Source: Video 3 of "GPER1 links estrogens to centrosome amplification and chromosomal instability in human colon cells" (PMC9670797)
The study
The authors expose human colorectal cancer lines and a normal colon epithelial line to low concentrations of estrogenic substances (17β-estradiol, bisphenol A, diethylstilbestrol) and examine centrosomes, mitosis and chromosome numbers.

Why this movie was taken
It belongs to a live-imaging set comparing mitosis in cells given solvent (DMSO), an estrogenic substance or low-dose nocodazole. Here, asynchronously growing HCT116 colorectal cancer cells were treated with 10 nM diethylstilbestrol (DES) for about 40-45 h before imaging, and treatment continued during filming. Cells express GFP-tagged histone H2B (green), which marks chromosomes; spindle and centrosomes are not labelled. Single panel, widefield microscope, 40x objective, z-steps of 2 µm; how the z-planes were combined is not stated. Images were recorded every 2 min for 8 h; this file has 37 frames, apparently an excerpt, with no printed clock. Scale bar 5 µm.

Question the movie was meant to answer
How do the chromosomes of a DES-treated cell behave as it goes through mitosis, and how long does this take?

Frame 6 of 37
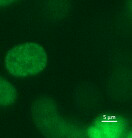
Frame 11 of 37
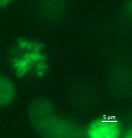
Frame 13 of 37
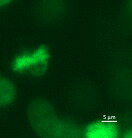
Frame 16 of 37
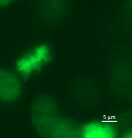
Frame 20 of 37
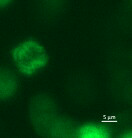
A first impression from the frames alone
The last chromosomes to align lie where the arm between two apparently merging poles had been. Seen: the three pockets lie at upper left, right and bottom, while the final division axis runs from upper left to lower right, between the right and bottom pockets. The lower-right arm lies between those two pockets in frames 8-10. A separate clump remains there in frames 11-12, a loop in frame 13, an arc in frame 14 and a thread in frame 15, all on that side of the plate. Inference: if the right and bottom pockets held poles that merged into the lower-right pole, chromosomes attached between them would be left on the polar side and have to congress late. This links the Y, the final axis and the one-sided loop, which the notes treat mostly separately. Chromosomes were not tracked individually, so continuity from arm to loop is inferred.

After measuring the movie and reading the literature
Late chromosomes lie near one earlier arm
In one treated colon cancer cell the last large group of chromosomes to join the middle of the spindle lay where one arm of an earlier three-armed figure had been, but the division angle fits the proposed pole merger poorly and similar late groups appear in two cells not described as multipolar.

A cell with more than two spindle poles can still divide in two if some poles merge. The first reader proposed that chromosomes lying in the arm between two merging poles reach the plate last. The decisive test, following poles and kinetochores, cannot be run: only histone is labelled. The weaker test that can be run, whether the division axis fits the named merger, came out against it in this cell.

What is seen, in one cell: in frames 8-10 the chromosomes form a roughly three-armed figure with arms near 100, 228 and 332 degrees. A group stays at 320-330 degrees through frame 12, and in frames 13-15 off-plate signal on the lower-right side is 0.16-0.18 of the total against 0.06-0.07 opposite; the excess is gone by frame 17. Total signal is steady and no frame repeats. But in frame 12 the top arm also leaves unaligned chromosomes, a small spur at the lower-left end persists to frame 18, and the loop, arc and prongs change too much for identity to be claimed.

What is inferred: taking pockets as poles, merging right and bottom predicts an axis near 162 degrees; frames 12-15 give 111-124 and anaphase 118-121. Merging right and upper left predicts 99, which is closer. Tilt prevents exclusion. A random axis leaves the lower-right arm on a pole side half the time, and some arm within 30 degrees of a pole 92% of the time. Against my own reading, the top arm lay nearer the axis yet cleared first.

Other movies: late one-sided groups are seen in 4 of 4 other treated cells and not in the single DMSO cell. One of them, V2, fits the proposal in side and roughly in angle. Two, V5 and V8, are described by the paper as having alignment defects only; V6 could not be scored. So the side agrees in 2 of 2 usable cells, the axis in 1 of 2. The off-plate measure is not specific across movies, since the DMSO cell also reads 0.15-0.20 on one side.

The source paper already shows the observation: Figure 4A stars this cell at t4 and marks unaligned chromosomes on both sides at t8 and on the lower right at t16; its Discussion proposes coalescence. The nearest paper opened, Silkworth 2009, describes pole coalescence and mis-attachment in colorectal cells; reviews cover branched plates and late polar chromosomes. Only the position rule is left, and it is untested.

I judge this ordinary late congression after a multi-armed prometaphase (about 70%).

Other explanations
(a) Right + bottom pole merger, as proposed (about 10% for this cell). For: side agrees; V2 fits. Against: the pockets predict an axis near 162 deg, but frames 12-15 give 111-124 and anaphase 118-121, a 38-51 deg miss.
(b) Right + upper-left merger, bottom pocket becoming the lower-right pole (about 15%). For: predicts 99 deg, 12-25 off, and would leave the TOP arm polar, as in frames 11-12. Against: does not explain the later lower-right set. Tilt or rotation could absorb 20-40 deg, so (a) and (b) are not separated. Upper-left + bottom (29 deg) misses by 80-90 and is the poorest fit.
(c) Never three poles: a two-pole spindle seen obliquely, with prophase folds (about 15%). For: weak fourth peak, haze in the upper-left pocket, no pole marker, 2-um z-steps. Against: deep three-fold pattern over 3 frames; the paper stars this cell as multipolar.
(d) Polar chromosomes behind a pole in any bipolar spindle. For: V5, V8.
(e) Focus or splice artefact (<3%): signal steady, no repeats.
(a)-(d) are ways of reaching late congression, so their figures overlap with the 70%.

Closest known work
Nearest opened: PMC2719800, Silkworth 2009. Colorectal lines incl. HCT116; multipolar prometaphase becomes bipolar by pole coalescence, with more merotelic attachments. Differs: outcome is anaphase laggards, not late one-sided congression; fixed-cell kinetochores.
PMC3509025 (opened): review; branched, Y-, V- or T-shaped plates between multiple poles, then clustering; close poles favour syntelic attachment.
PMC9101661 (opened): review; chromosomes near or behind poles align late, more so with incomplete pole separation; cites coalescing multipolar spindles.
PMC9670797 (source, opened): same cell, same marks, no position rule.
Not opened, openings only: PMC6359495, PMC4579388, PMC6422193.
Left as new: only the untested position rule, that the arm between merging poles supplies the last chromosomes.

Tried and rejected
Plate-coordinate analysis of frames 8-11 rejected: plate axis poorly defined (aspect about 1.1-1.4). First script crashed on DMSO and was redone. Frame 19 right-side value touches the neighbour nucleus and is ignored. Off-plate fraction fails as a strict control across movies: DMSO V1 has 0.15-0.20 on one side in frames 10-16 with no detached loop, V2 has 0.16-0.20 in frames 16-18 after alignment, and in V5 frame 11 both sides are similar (0.20 and 0.19) despite a visible loop. Loop counts in other movies are therefore by eye; V8 does show numbers (0.23, 0.18, 0.14 against 0.14, 0.12, 0.09 in frames 8-10). Centrosome and kinetochore tracking cannot be done with H2B alone.

